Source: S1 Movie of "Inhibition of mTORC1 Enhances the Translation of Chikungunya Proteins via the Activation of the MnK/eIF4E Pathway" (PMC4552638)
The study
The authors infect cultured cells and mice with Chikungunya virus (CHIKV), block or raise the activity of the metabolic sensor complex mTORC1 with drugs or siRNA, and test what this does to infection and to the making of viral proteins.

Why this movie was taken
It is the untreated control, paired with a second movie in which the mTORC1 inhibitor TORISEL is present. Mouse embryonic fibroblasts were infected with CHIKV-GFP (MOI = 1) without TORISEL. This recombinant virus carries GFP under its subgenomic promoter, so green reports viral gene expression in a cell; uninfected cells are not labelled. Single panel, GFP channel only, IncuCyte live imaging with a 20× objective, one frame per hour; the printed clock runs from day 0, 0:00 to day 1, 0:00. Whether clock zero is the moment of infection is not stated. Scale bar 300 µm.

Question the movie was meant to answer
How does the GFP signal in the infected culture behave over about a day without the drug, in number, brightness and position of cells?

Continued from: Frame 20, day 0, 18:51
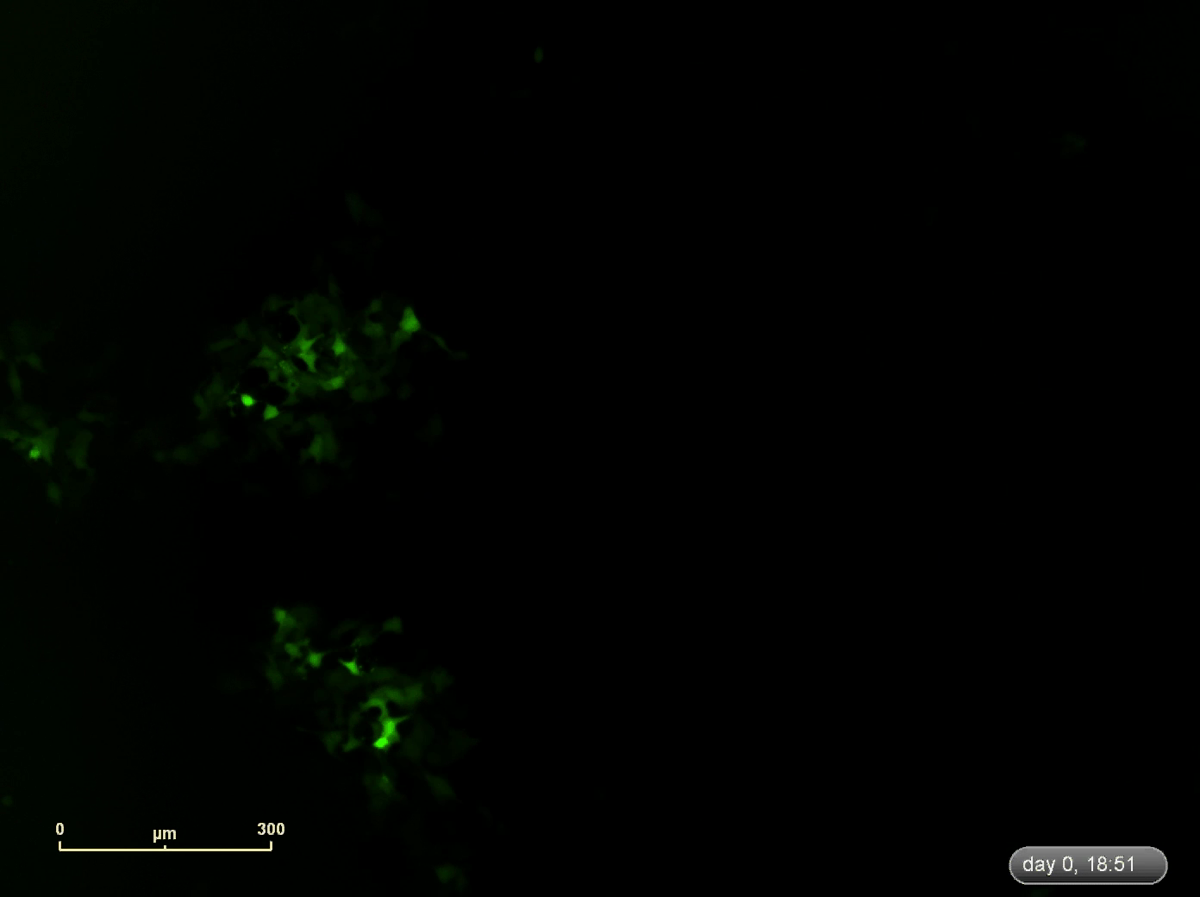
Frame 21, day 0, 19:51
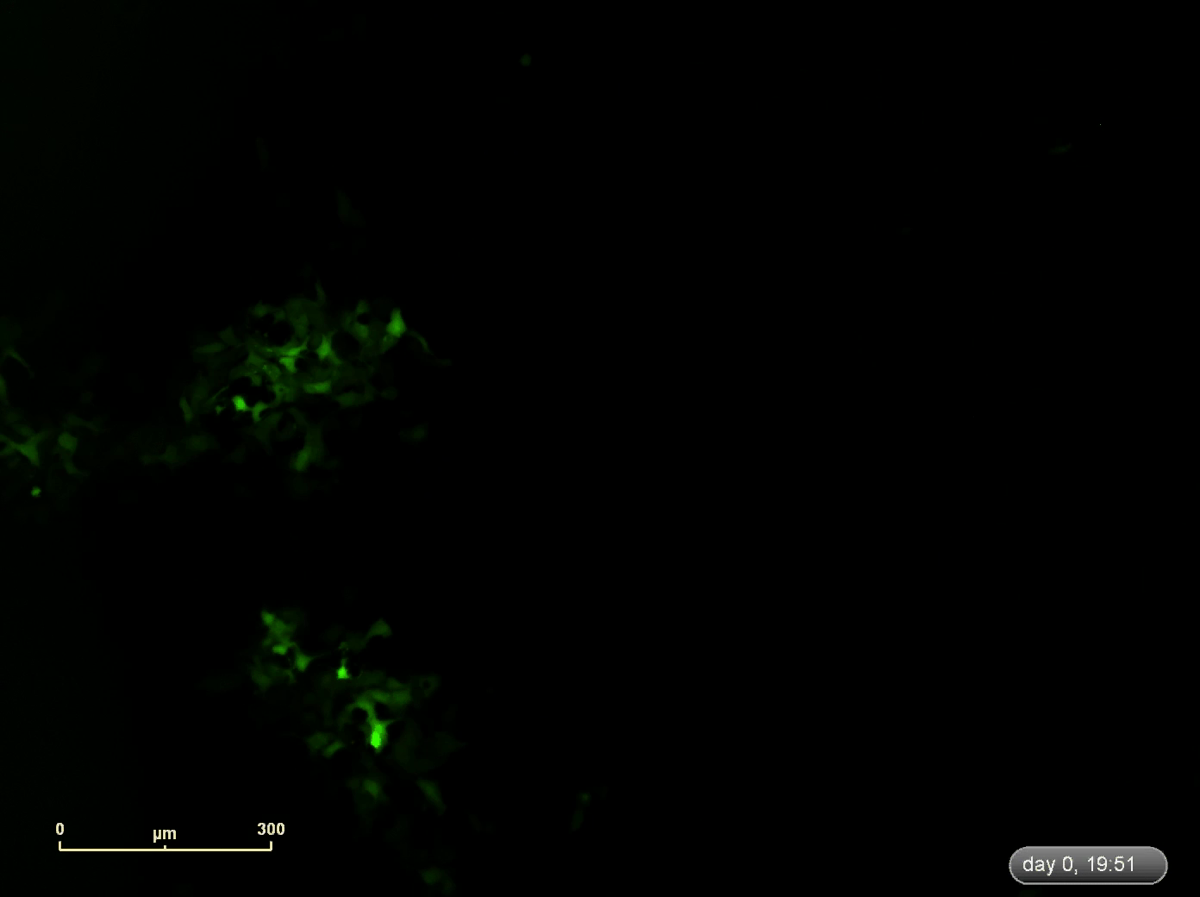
Infected fibroblasts in the cores are still contracting and re-spreading, so compaction is often reversible here. In the lower focus, the cell that had regained pointed arms draws in again to a small, intense body, trailing a thin strand toward GFP-positive fragments. Repeated contraction fits failing adhesion or contractile blebbing, with death possible but not shown. The compact neighbour in the upper focus spreads into a crescent, and the intense cell beside it persists, less round, with its GFP retained.

In the edge focus, the round bright body is gone from the star-shaped cell. A smaller one, about 10 µm across, has appeared where a dim cell lay an hour ago, once the whole field's stage shift of about 18 µm is allowed for. The dim cell is gone and the total GFP at its site is unchanged, so it most likely rounded up, concentrating what it already held. The earlier body has probably detached or lysed.

Recruitment continues: the patch below the upper focus strengthens, and a faint site emerges roughly 200 µm beyond the lower focus, possibly seeded by diffusing virus or a late first-round infection. Another faint fibroblast becomes clear beyond the upper focus, about 130 µm from the isolated dim cell. Far across the culture, the faint distant cell contracts.

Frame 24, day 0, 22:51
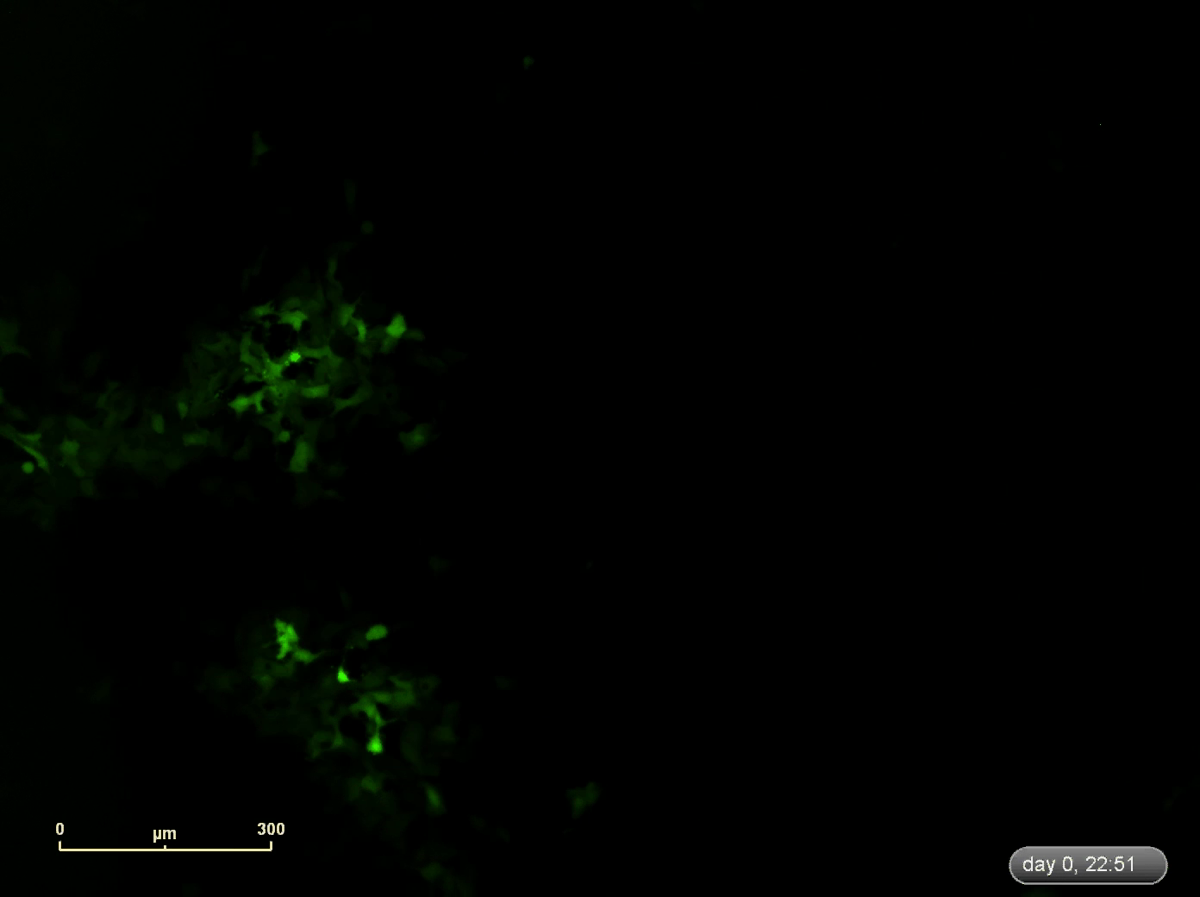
The edge and upper foci are joining as fibroblasts in the corridor between them cross the GFP threshold: patches that were barely detectable become a nearly continuous dim band by 22:51. Dim expressers also thicken around the lower focus and extend toward the older cell below it, and the site about 200 µm beyond it strengthens into distinct bodies. Dim cells behind brighter, older ones are what successive rounds of local infection would produce. The newer fibroblast near the isolated dim cell gains about fivefold in GFP over three hours and overtakes it, so the long-lived dim cell seems weak rather than simply late.

Cytopathic change continues in the cores. Two small round bodies in the edge focus at 20:51 are gone from their sites an hour later, which fits detachment or lysis of dying cells, though loose ones could have drifted; another round body is there by 22:51. A stretched cell in the upper focus contracts into a round, intense body, while the compact cell I had suspected of dying re-spreads into a branched shape with its GFP retained, so it was probably alive. The brightest lower cell becomes lobed, then compact, then smaller and dimmer. Roughly 40% of the bright signal at its site is lost in two hours, so it is losing GFP rather than only contracting, probably by shedding or leakage.

The faint distant cell, contracted an hour earlier, falls to barely detectable remnants at 20:51, which fits lysis or detachment. A dim patch appears at the flank of the gap between the large foci, but most of the culture stays silent.

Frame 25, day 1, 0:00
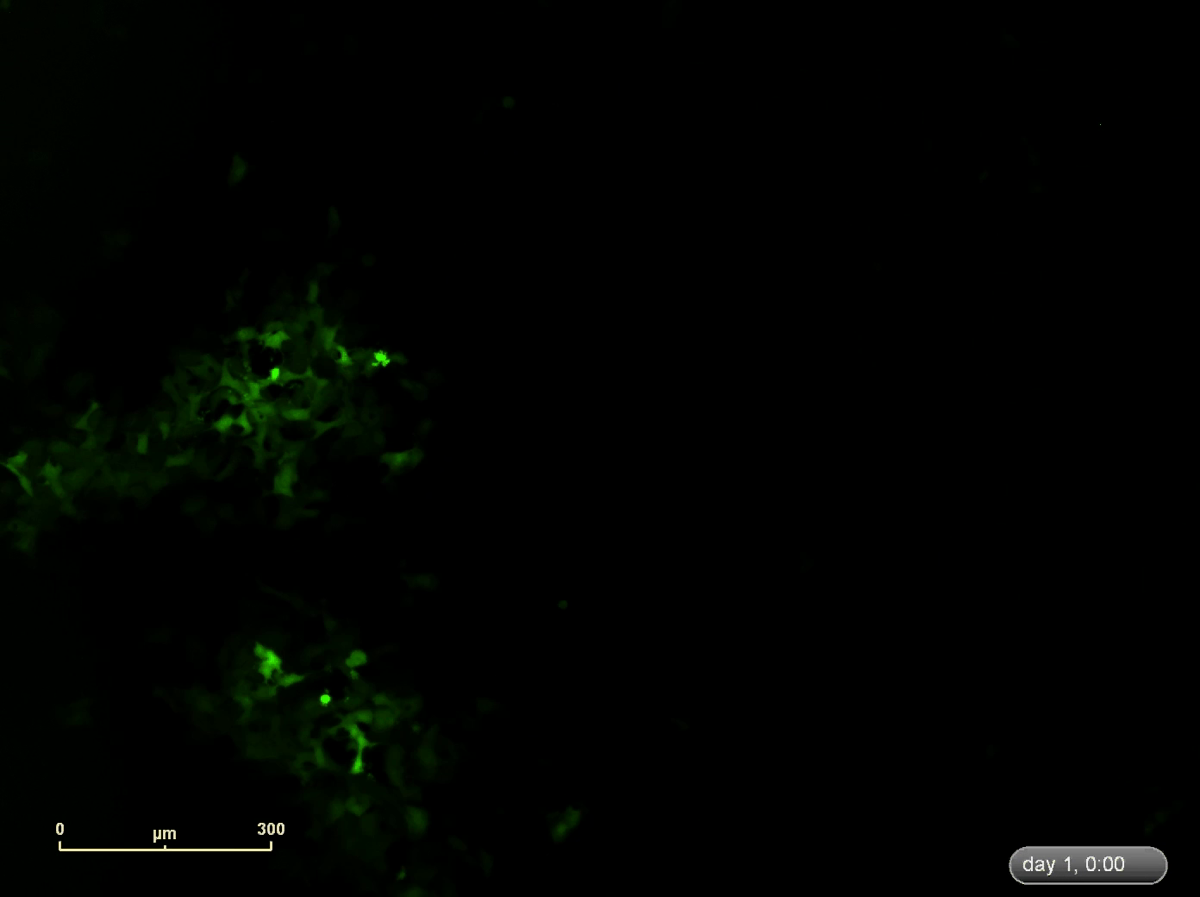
The infected cores are still shedding adhesion while the rims recruit slowly. On the outer flank of the upper focus, a fibroblast that was smooth and polygonal contracts into an intense, knobbly body with its GFP content unchanged, so the brightening is concentration, not new synthesis. Such blebbing is typical of apoptosis, though earlier reversals mean death is not yet shown. The compact cell in the lower focus becomes a small sphere, so it has probably let go of the substrate. Dark spaces in the upper core persist, some crossed by thin arc-shaped strands, but their share of the core has not grown in this hour; they could be cells lost or retracted, or GFP-negative cells.

All positive cells shift together by about 40 µm, which is stage movement rather than migration. The round edge cell would still lie just inside the view after that shift, yet no round body is there, so it has re-spread, drifted off or been lost.

The corridor stays GFP-positive, and an angular cell there becomes clearer. A faint thin process, roughly 100 µm long, now reaches into the gap above the lower focus, and the dim patch at the gap's flank brightens.

Over the day without TORISEL, the two cells first seen and a third at the edge have become three foci of many expressers, two of them joined, yet most of the culture remains silent. Short-range spread therefore probably dominates, with cytopathic change beginning in the older cells.

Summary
CHIKV-GFP turns a fibroblast into a visible expresser once its genome has been translated, replicated and transcribed from the subgenomic promoter. The same RNA encodes structural proteins, so expressers can also become sources of virus. At 0:00 two very dim candidates are present. By 2:51 their rising signal and changing shape identify them as live cells, a distant third appears, and a very faint body lies near the lower one. By 8:51 all three sites have become small groups. From 11:51 to 14:51 the older cells brighten while dim neighbours switch on around them, which fits successive local rounds of infection. From 15:51 some bright core cells contract, fragment or disappear, probably through cytopathic detachment or lysis, although several contracted cells later re-spread. By 22:51 the edge and upper foci are linked by a dim band of expressers. At day 1, 0:00 the foci have bright cores with intense compact bodies and broad dim rims, and most of the field remains silent.

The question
Without TORISEL, the number of GFP-positive fibroblasts rises from about two to many dozens, mainly in three expanding foci, two of which join; detectable GFP grows from about 0.02% to 4% of the field. Individual cells brighten over hours, but brightness becomes uneven: older cores are brightest, later rims dim, and some bright cells vanish. A few expressers arise far away. Frames at 0:00, 8:51, 14:51, 19:51 and day 1, 0:00 show this. The movie answers the descriptive question clearly for this field, but cannot give the infected fraction because uninfected cells are unlabelled. Contraction can raise brightness without new synthesis. Alone it says nothing about mTORC1. In the paired TORISEL movie, a similarly sparse start (more sites by 2:51) ends with GFP over about 58% of the field by the same measure, so inhibition goes with far wider expression there. With one field each and different early seeding, replicate fields are still needed.

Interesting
1. Infection stays focal despite the nominal MOI of 1. Effective infectivity may be low, with spread by local virus release or cell contact, or interferon may protect distant cells. In other work, wild-type MEFs given CHIKV-GFP at MOI 10 or 50 were only about 15% positive at 24 h and released interferon-β (PMC3355096), so a restrictive culture is plausible. The focal pattern is certain; its cause is not. Contact-mediated transfer can resist neutralising antibody (PMC11796390), so antibody in the medium, interferon-receptor-deficient fibroblasts and a nuclear label would separate these explanations.

2. Some core fibroblasts contract into intense bodies and then re-spread. One in the upper focus, compact from 16:51, is branched again by 22:51 with its GFP retained; one in the lower focus regains arms at 18:51 but ends as a sphere. Rounding may therefore precede death by hours or be reversible, whereas abrupt loss of GFP, as at 15:51 and 17:51, is the better sign of lysis or detachment. I am moderately confident, since hourly frames could confuse neighbours. Imaging every few minutes with caspase and membrane-permeability dyes would test it.

3. Two isolated expressers, the upper one followed from 5:51 and another clear by 8:51, level off at low GFP and never form dense foci, while the founders seed many neighbours. The upper one gains only one or two very dim companions; the other compacts by 10:51 and persists. A later cell about 130 µm from the upper one rises several-fold between 19:51 and day 1, 0:00 and overtakes it, so late onset alone is a poor explanation. They may be restricted infections releasing little virus, or lie in sparse areas. Confidence is low to moderate. Viral RNA FISH, an interferon reporter and single-cell virus-release assays, with local cell density measured, would distinguish these.

